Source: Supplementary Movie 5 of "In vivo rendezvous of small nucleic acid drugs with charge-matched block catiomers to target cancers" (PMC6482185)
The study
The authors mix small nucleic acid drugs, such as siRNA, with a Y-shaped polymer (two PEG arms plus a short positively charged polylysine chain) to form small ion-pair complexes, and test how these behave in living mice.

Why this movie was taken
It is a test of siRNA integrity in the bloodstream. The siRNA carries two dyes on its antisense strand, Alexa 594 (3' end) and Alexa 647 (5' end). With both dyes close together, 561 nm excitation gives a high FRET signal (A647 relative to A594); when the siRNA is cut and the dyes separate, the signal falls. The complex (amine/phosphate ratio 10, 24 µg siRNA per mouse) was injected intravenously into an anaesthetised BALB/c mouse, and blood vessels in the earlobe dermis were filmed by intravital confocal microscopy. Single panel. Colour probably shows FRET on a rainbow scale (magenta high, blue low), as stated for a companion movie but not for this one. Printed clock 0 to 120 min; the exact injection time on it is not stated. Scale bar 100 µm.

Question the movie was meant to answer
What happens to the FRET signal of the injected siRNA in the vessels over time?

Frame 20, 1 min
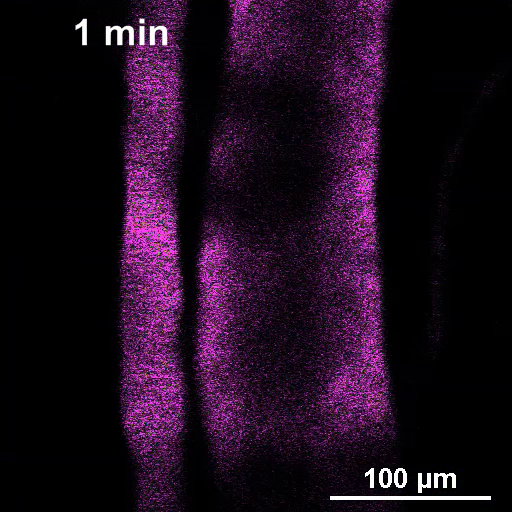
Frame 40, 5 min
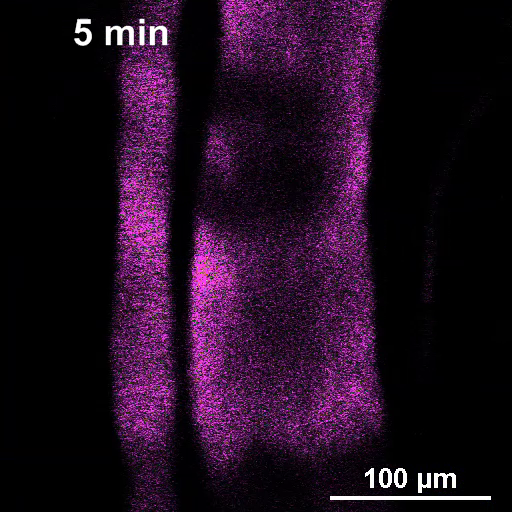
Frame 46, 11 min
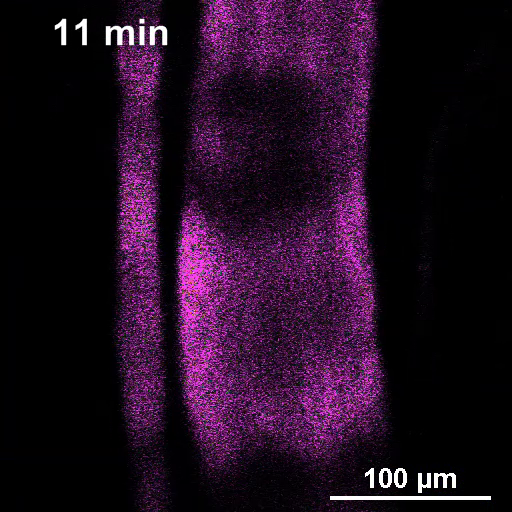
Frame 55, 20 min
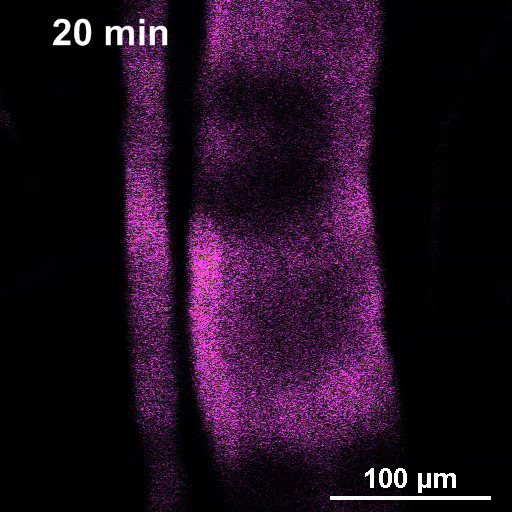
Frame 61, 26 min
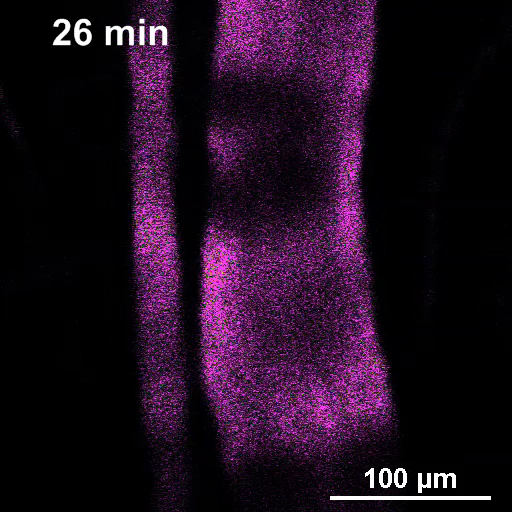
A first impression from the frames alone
The faint capillary often displays a lower ratio than the large vessels fed by the same blood, so low ratio in dim places may not mean cleavage or absence of intact siRNA. Frames: the capillary is faintly high-ratio on first filling (frame 9), looks mostly low-ratio or mixed from about 1 min onward, and at times shows a high-ratio stretch again (frame 40). Meanwhile the two large vessels stay high. Knowledge: the same circulating plasma should perfuse all three, and strand cutting confined to one capillary is unlikely. Inference: a few siRNA photons added to low-ratio tissue background pull the displayed ratio down. This weakens the leak test in the notes: a small amount of intact siRNA in the dermis could also appear low-ratio, so 'no high-ratio signal outside vessels' does not exclude slow leakage. Less likely, the capillary lets in little labelled plasma after the first pass.

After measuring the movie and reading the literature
Dim capillary looks low-FRET because it is dim
One faint skin capillary looks as if its siRNA gives less FRET than that in the large vessels, but equally dim edges of those vessels show nearly the same colour in 19 of 20 time blocks, so the difference follows faintness and gives no sign of cutting inside that capillary.

What cannot be tested comes first. The movie gives colours, not donor and acceptor counts, and there is no dilution series of intact siRNA. The cause of the low colour can therefore only be inferred. Everything below concerns one capillary in one mouse.

The capillary does look lower on the FRET scale, in 14 of 14 windows. It does not switch at one minute: it is low at first filling (red/blue 0.82, arteriole 1.05) and drifts to 0.77 by frame 39. Its step near frame 40 comes with an image shift.

The useful comparison is with equally faint places that receive light from the same blood. At the rims of the large vessels, brightness-matched colour is within 0.05 of the capillary in 19 of 20 time blocks. The mean difference is 0.000, SD 0.025, smaller than the scatter between upper and lower rims, SD 0.046. Not everything agrees: a wider reference leaves the capillary lower by 0.010, the early blocks are lower by 0.008, and the dim venule core is higher late, 0.46 against 0.35. These gaps are small beside the early 0.2 difference from the arteriole, except the late core.

Thus faintness accounts for most of the apparent difference. Why faint places look bluer is less certain. The first reader proposed tissue light. Tissue is blue before injection, but adjacent light is only 0-1% of capillary light in frames 9-36, rising to 12-40% from frame 51. Tissue light may matter late; photon noise is a possible early cause, reproduced in an uncalibrated simulation. Encoding alone moved the simulation the wrong way.

Strong early cutting is unlikely. RNase lowers the solution signal about 2.6-fold (Supplementary Fig. 5b), and a two- to threefold drop in the simulation would move the colour well beyond the differences measured. Partial or late cutting remains possible.

Movie 2 limits generalisation. Its dimmest pixels are also blue, but 2 of 3 reliably bright small-vessel regions differ from matched edges, one catching up over about four minutes and one staying low. There, donor polymer and acceptor siRNA were injected separately. In Movie 5 both dyes share one strand, so slow entry should only dim a vessel.

The paper's vein result, flat in Fig. 3f, is untouched. Its figures that I viewed do not calibrate ratio against brightness. Noise and background bias in thin, dim ratio images is already published, and background-corrected, calibrated FRET exists in living mice. The caution that blue in dim tissue cannot exclude some intact siRNA is reasonable, but it is a measurement limit and not new biology.

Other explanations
(1) Local cleavage in this capillary, about 4%. For: lower colour; early mean slightly below the rim (-0.008). Against: low from first filling; within 0.05 of matched rims in 7 of 7 early blocks. RNase lowers the signal in solution from about 1.4 to 0.53 (Supplementary Fig. 5b); in the toy model a fall from 6 to 3 or 2 takes R/B from 0.81 to 0.61 or 0.47. Partial cleavage is not excluded, and late power is reduced by tissue light. (2) Poor or delayed plasma entry, about 6% as a separate cause. For: vessel-specific lag or persistent low ratio is seen in 2 small-vessel regions of Movie 2. Against: in Movie 5 both dyes are on one strand, so delay alone should dim the vessel and not change the intrinsic ratio. (3) Different scattering loss of the two emissions with depth, about 5%: untested. (4) Movement or focus explains the frame 39-43 step, not the low colour from the start.

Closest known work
Nearest: PMC8418531 (opened in part). A uniform two-fluorophore sample shows false ratio gradients in thin, dim regions because of noise and background subtraction. Same principle; cell edges rather than vessels, and there the edge bias was often upward, so the direction differs. PMC9941493 (opened in part): per-pixel autofluorescence correction where autofluorescence relative to signal varies; cells and beads. PMC4968657 (opened in part): FRET integrity of lipid carriers in living mice with pre-injection background subtraction and calibration; whole-animal imaging. PMC12020413 (opened in part): FRET of carriers in brain vessels including capillaries, with a measured decline over 120 min; no brightness matching in the passages read. PMC6482185 is the source. PMC5344492 was seen only in a search. Left as new: only the application to this one capillary.

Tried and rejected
Switch at 1 min: rejected. Tissue background as the sole cause from the start: not supported. Compression as sole cause: opposite direction in simulation. One brightness rule for all vessels in Movie 2: rejected, 2 of 3 reliably bright regions deviate. Late blue rise as unchanged tissue only: unresolved; correlation with the pre-injection image is 0.43 right and 0.26 left, without drift correction, while display scaling appears to change. Wider matched reference in checks could include late tissue; repeated with rims only. Coarse band in a check, frames 61-75: capillary pixels were dimmer (13.8 against about 18), not a fair match. Background-subtracted R/B (0.65-0.84, up to 1.00 with a wide box) was noisy and depended on the box. Two badly placed Movie 2 regions in a check were discarded.

